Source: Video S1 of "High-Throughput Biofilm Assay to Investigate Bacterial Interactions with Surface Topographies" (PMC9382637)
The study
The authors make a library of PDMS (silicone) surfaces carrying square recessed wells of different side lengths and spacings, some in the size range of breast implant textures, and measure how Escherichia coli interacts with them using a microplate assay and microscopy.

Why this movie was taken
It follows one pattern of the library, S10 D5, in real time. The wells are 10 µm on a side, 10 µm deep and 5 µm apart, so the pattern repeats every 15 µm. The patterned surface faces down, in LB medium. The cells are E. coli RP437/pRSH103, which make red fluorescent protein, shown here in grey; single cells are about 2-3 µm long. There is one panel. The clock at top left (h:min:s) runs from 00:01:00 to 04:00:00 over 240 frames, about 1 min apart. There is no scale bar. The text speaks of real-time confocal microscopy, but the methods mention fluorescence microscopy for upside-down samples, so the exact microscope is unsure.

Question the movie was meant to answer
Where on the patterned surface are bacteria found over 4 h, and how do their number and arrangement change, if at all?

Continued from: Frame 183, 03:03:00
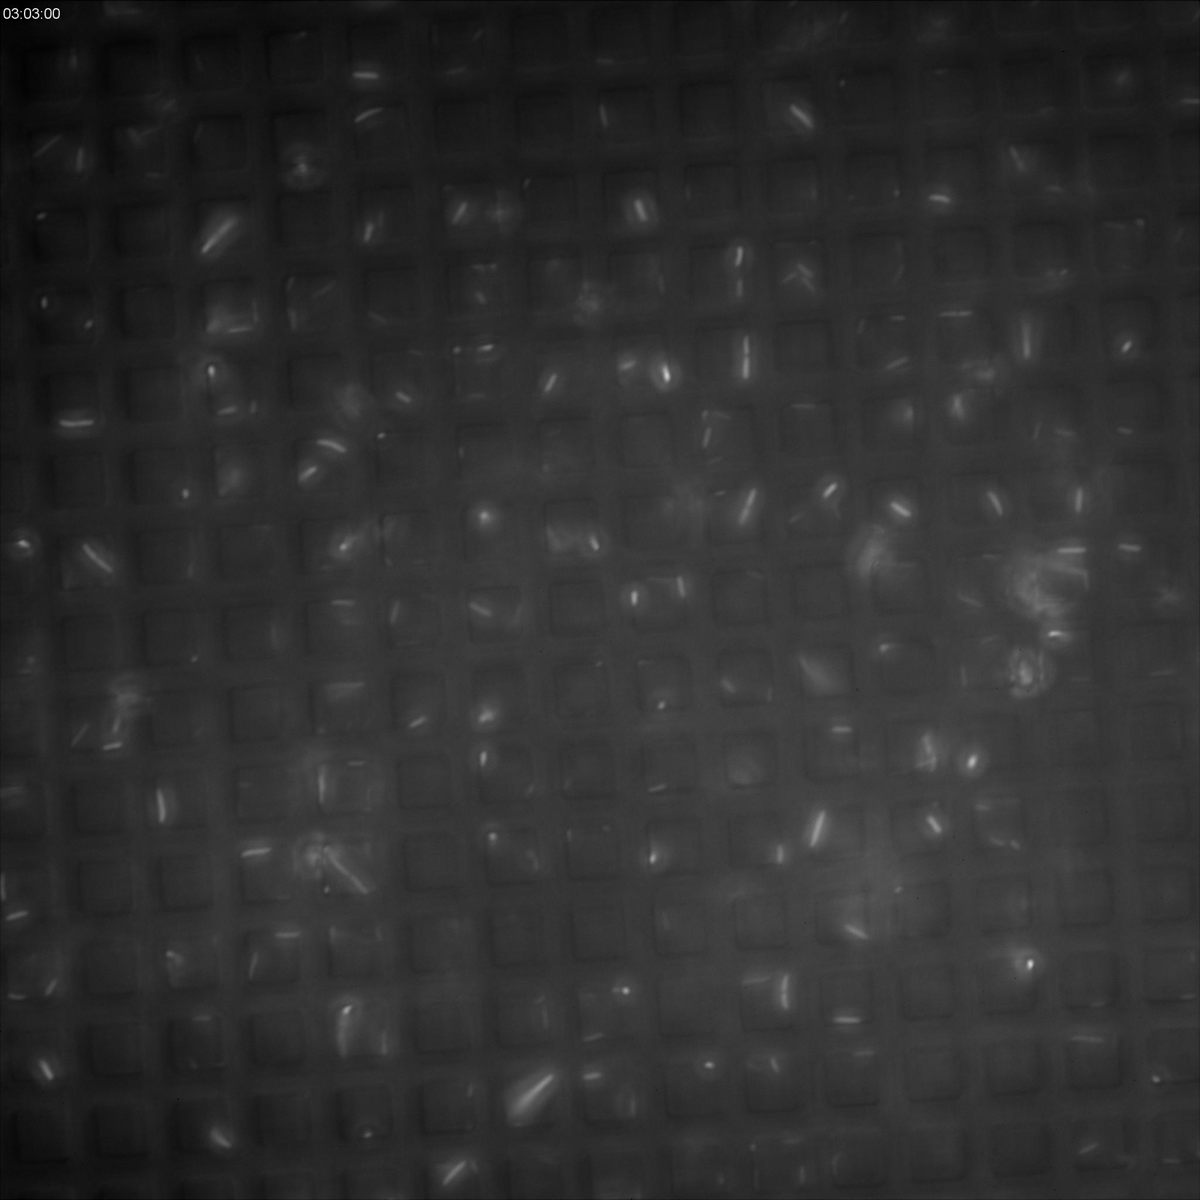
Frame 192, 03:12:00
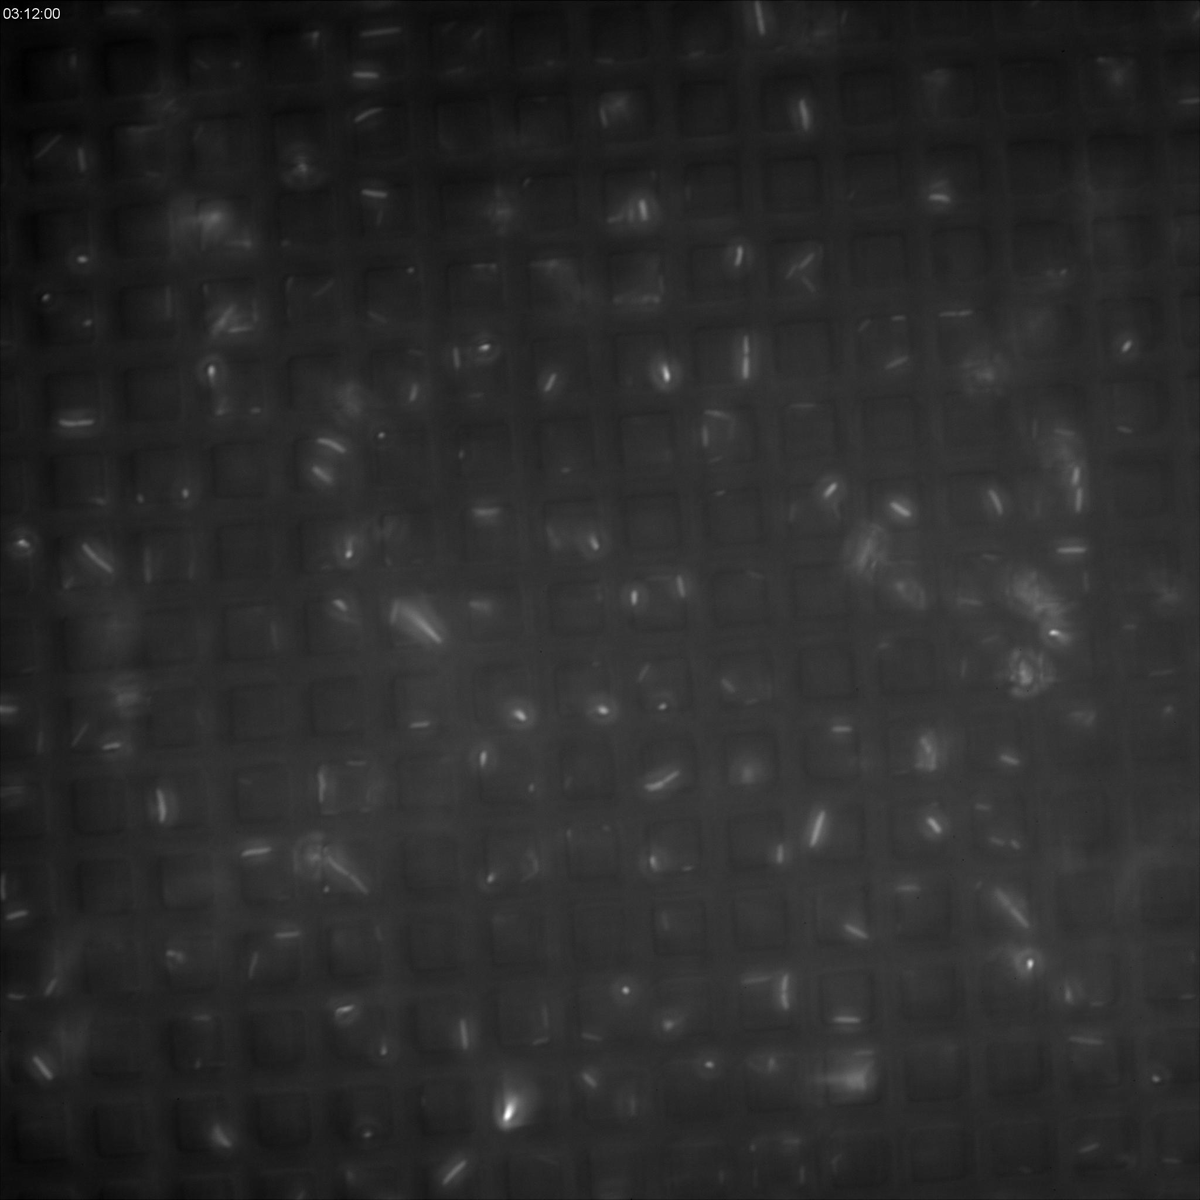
The attached population holds a large, firm core, while several long cells show how much body a weak attachment can leave free. A bright body near the lower margin swings from one diagonal to the other by 185 min, is upright at 189 min and shrinks to a bright spot by 191 min, all near one site. It is probably held at one end and now standing up. A second long body flips its angle by 189 min and is no longer distinct by 191 min. A third appears by 191 min and turns by 192 min; the fan of blur beside it probably reflects swinging during the exposure.

Shorter cells behave likewise: a tilted rod present by 185 min becomes a compact spot from 189 min and stays. The two-cell chain still lies across its well.

Turnover continues, with bright residents lost and several bright cells new at 192 min, too recent to count as settled. The largest haze has contracted again, so its spread at 183 min probably reflected mobile or out-of-focus cells rather than growth.

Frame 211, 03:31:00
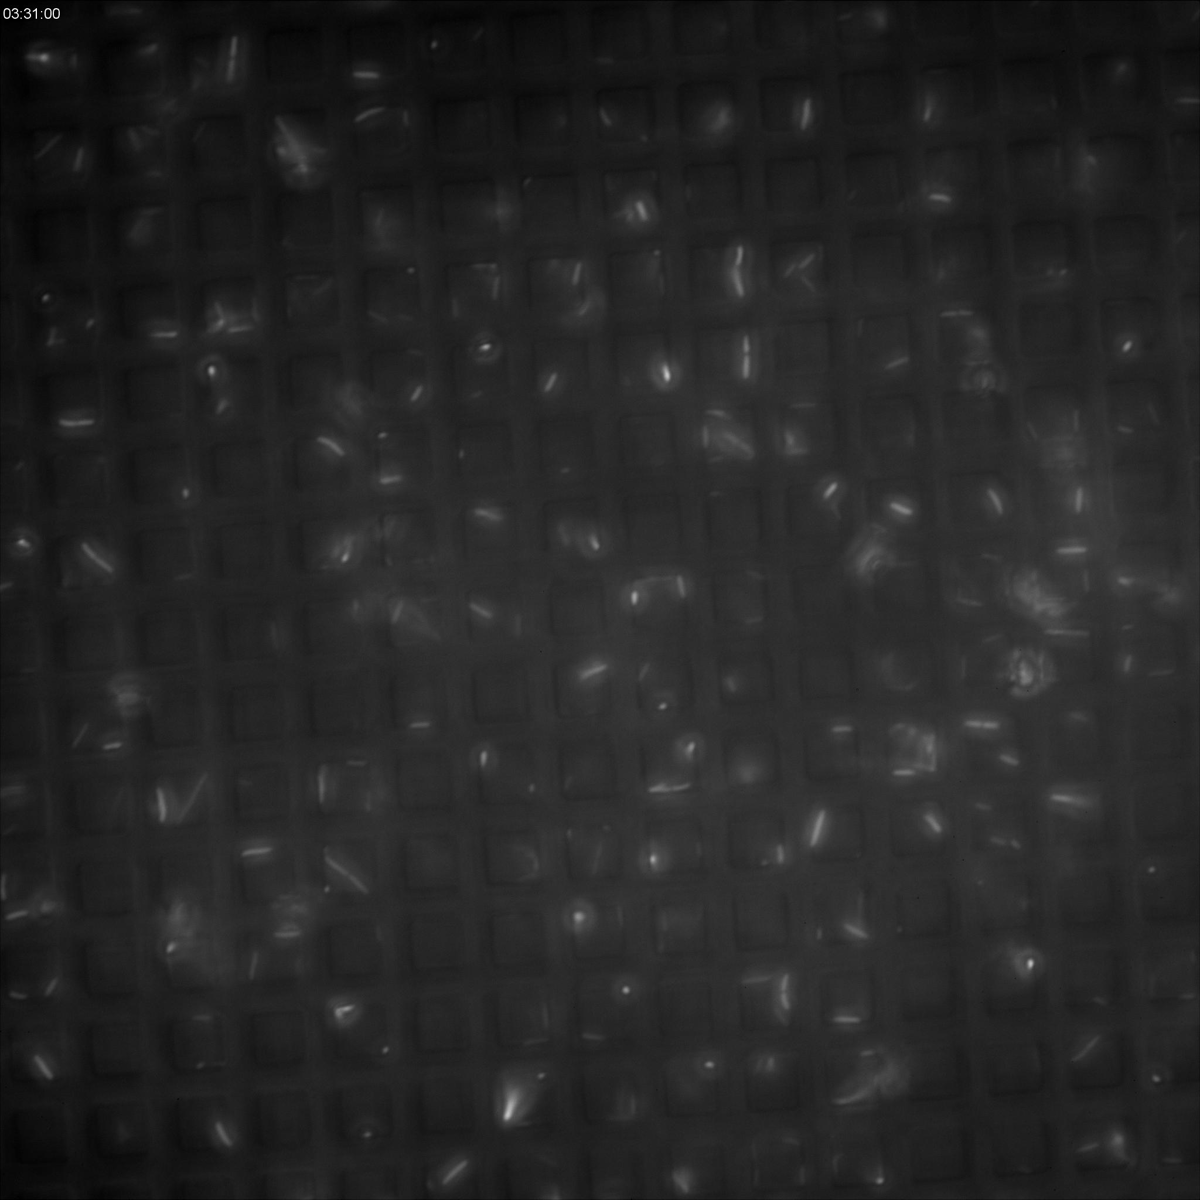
The attached population keeps gaining and losing cells around its core, and cell division on the silicone is now visible. The 7 µm rod held upright along a well wall since 99 min had lengthened while its mid-cell dip deepened; between about 204 and 210 min the dip becomes a clear gap, leaving two cells end to end. A flat rod in another well, 3.6 µm long at 122 min, now also shows two halves totalling nearly 6 µm. Both steps took more than an hour, far slower than *E. coli* usually divides in rich warm medium.

The out-of-focus ridge resident beside the two-cell chain, held since the first minutes, leaves between 208 and 211 min. A passing blur lies about half a well away at 211 min, perhaps the same cell. The chain does not move, so it is held by the silicone and not by that neighbour.

Recruits also settle against residents. By 205 min a rod lies along a well edge between two older cells and remains, and from 208 min a slanted body about 10 µm long forms a V with an upright resident. Long cells still let go: the one with the blurred fan is gone by 193 min. Most other residents persist, and no spreading microcolony forms.

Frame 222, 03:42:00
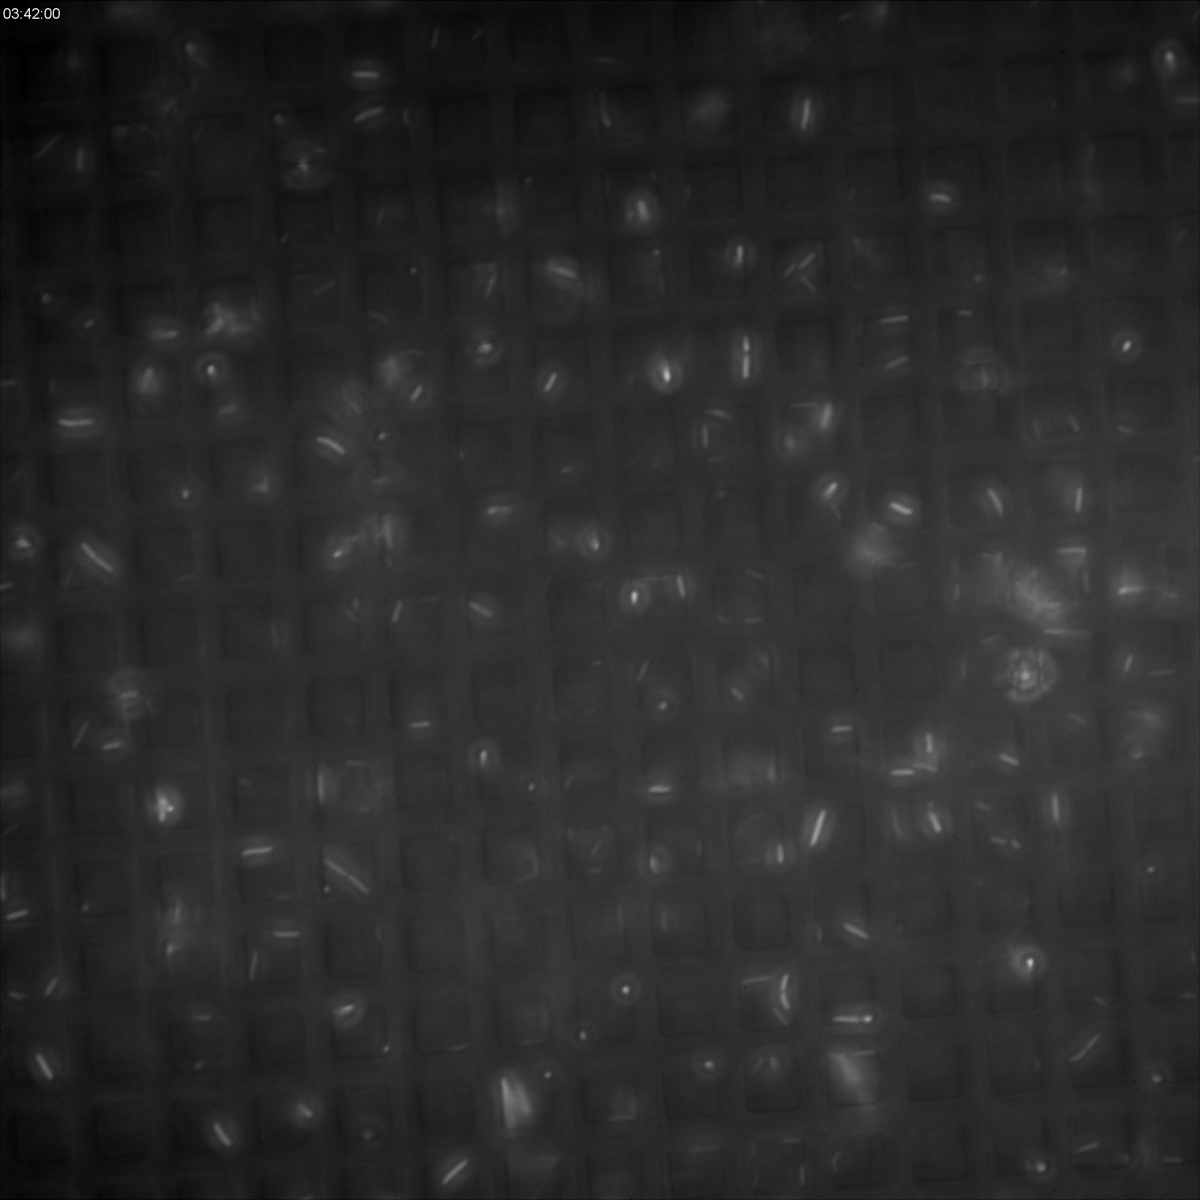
The attached population stays near balance: the core holds while weakly anchored cells swing or leave, and one daughter cell departs. The flat rod that had split into two halves loses one of them between 216 and 217 min, leaving a cell of about 2.5 µm in place. Division therefore happens on the silicone, but a daughter can leave at once, which helps explain why pairs do not become clusters.

One body in the lower part of the field is a bright spot at 213 min, a blurred rod or fan at 215 and 217 min, then takes the opposite diagonal at 218 and 220 min and fans out again by 222 min. It is probably held at one end and swinging, perhaps driven by its flagella.

From 214 min a bright spot stays at the end of another flat rod. It appears within a minute and the rod does not shorten, so a recruit standing on its pole is likely. The V loses its slanted arm by 217 min. Contact can be very brief: a long bent body meets the end of an older short rod at 211 min and is gone a minute later.

Several other residents depart. The right-hand haze looks larger, but its earlier spread reversed, so growth is unproven.

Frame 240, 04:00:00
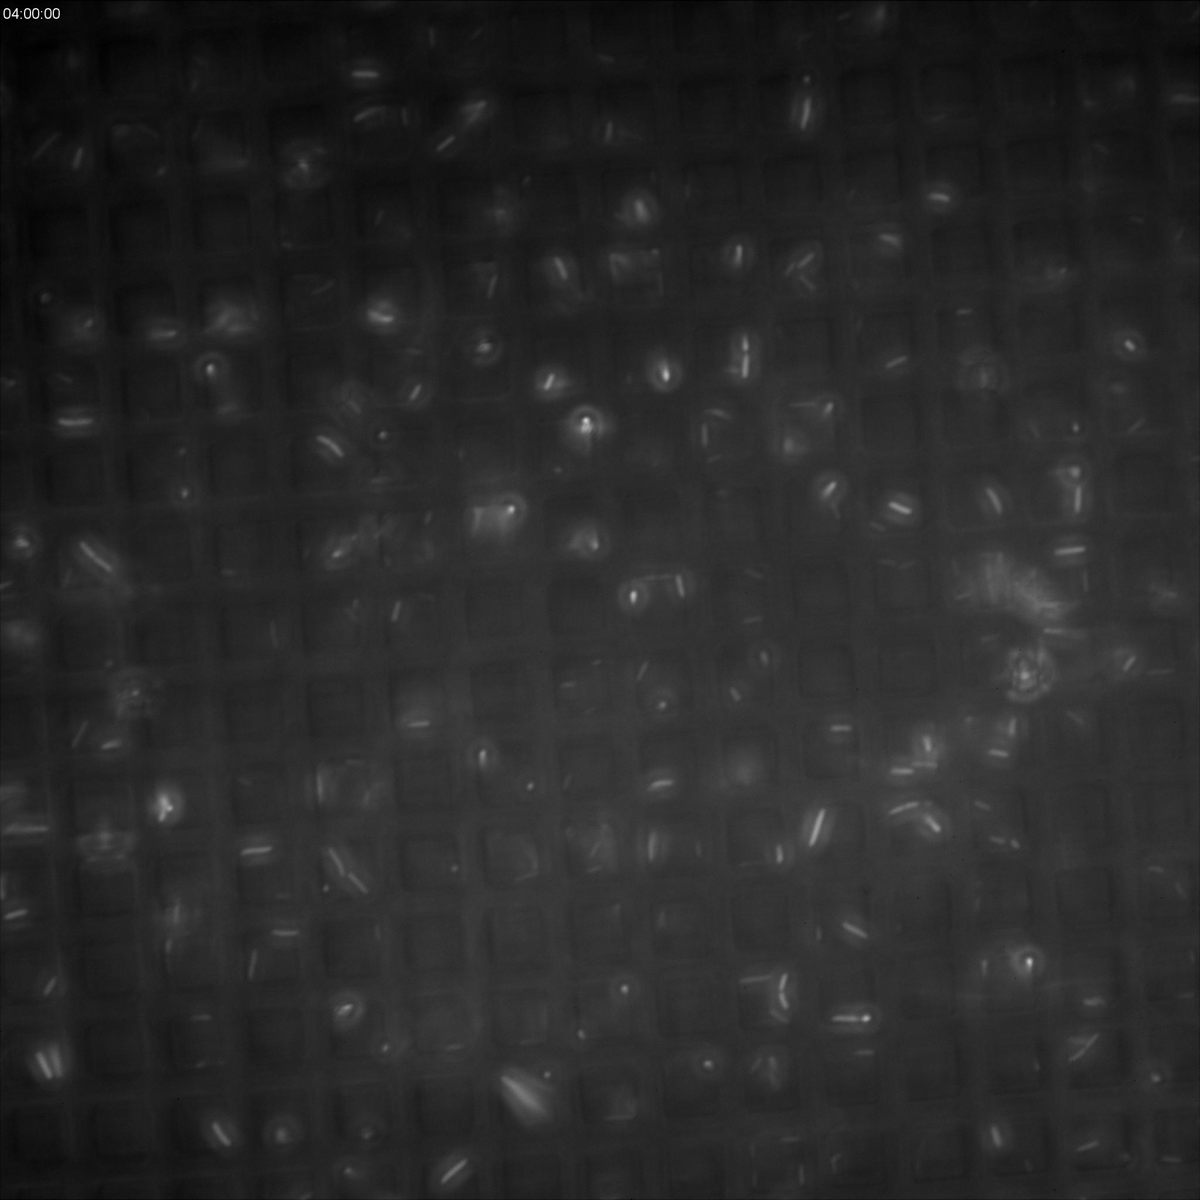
After 4 h the attached population is larger but still mostly scattered, and its sharp cells sit mainly inside the wells. About 85% lie within well outlines, many along walls, and most occupied wells hold a single long-held cell, about as expected if each cell arrives independently. Ridge residents are out of focus here, so they are undercounted.

The two-cell chain lying diagonally across one well bends at its existing junction from 228 min and is still two angled arms of about 5 µm at 240 min. The joint has probably loosened, although nothing shows the cells separating. Another upright rod, over 6 µm, curves as its mid-cell notch deepens, so it may be nearing division.

Weak holds persist: the body that swung from 213 min is gone by 223 min, and another comes and goes by 229 min. A third, standing as a bright spot until 221 min after more than half an hour at its site, now tips over and fans about that point to 240 min. Another rod becomes a bright spot with a fan of blur, probably anchored at one pole.

One hazy object disappears by 236 min. It was probably a single out-of-focus cell swinging on a ridge, and neither it nor the remaining haze became a microcolony. Over 4 h, retained arrivals explain most of the increase, with slow growth and a few divisions adding to it.

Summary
*E. coli* colonises this downward-facing silicone by repeated contact and selective retention, and the site of retention moves from ridges to wells. In the first 20 min visible cells become fewer, and all the cells that hold for at least 8 min sit on ridges or rims; one stays about 3.5 h and another to the end. From about 70 min the wells lose their broad dark margins one by one, probably as medium replaces trapped air, and new cells are then held mainly inside them.

From 81 min, at a steadier focus, lasting residents accumulate along well walls. Most contacts still last only a minute or two, and many holders swing, stand up or tip over, as expected if one end is anchored. Attached rods lengthen slowly. One long rod splits into two by about 210 min, and another divides and loses a daughter at 217 min. No spreading microcolony forms: the lasting hazes traced back are mostly out-of-focus ridge cells. Retained arrivals explain most of the gain.

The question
The movie answers this partly. Early held cells lie on ridges. After 81 min about 85% of sharp cells lie within well outlines, against 44% expected by area. Cells held for 10 min or more rise from roughly 20 at 61 min to 30 at 81 min, 100 at 161 min and 145 at 230 min. Refocusing at 21, 41, 61 and 81 min changes what is visible, and ridge cells are undercounted after 81 min, so a well preference across all depths is unproven. However, between 61 and 80 min, with focus nearly steady, 24 of 26 new lasting contacts were in wells, so the shift is not only focus. At the end about 90 of roughly 210 wells hold a long-held cell, usually one, much as random arrival would give.

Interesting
1. Wells change appearance one by one between about 70 and 100 min, while neighbours at the same focus do not. Up to 80 min, those that have changed hold a sharp cell about three times as often. Trapped air dissolves from submerged cavities in other work (PMC5269735), so wetting may control access. My confidence is moderate. Reflection imaging or pre-wetted wells would test it.

2. Some cells appear tethered at one end, alternating between rod, bright spot and blurred fan (120–142 and 183–240 min). RP437 on 5 µm wide PDMS lines often lands by one pole and spins before settling, and flagellar mutants orient differently (PMC4944170). I am confident of partial attachment, less so of its motor. Fast imaging of paralysed and fimbria-deficient cells would help.

3. Attached rods grow slowly: most followed closely gain about 15 to 35% in two hours, with constrictions taking over an hour. On 5 µm wide PDMS lines, RP437 cells were also longer and clustered less (PMC4944170). Surface stress, light or a cool stage could contribute. Membrane labels, lower light doses and a flat control would help.

4. Rods beside walls lie nearly parallel to them in about 60 to 80% of cases, against a third by chance. Confinement and light scatter may contribute. Confocal z-stacks and round wells would decide.

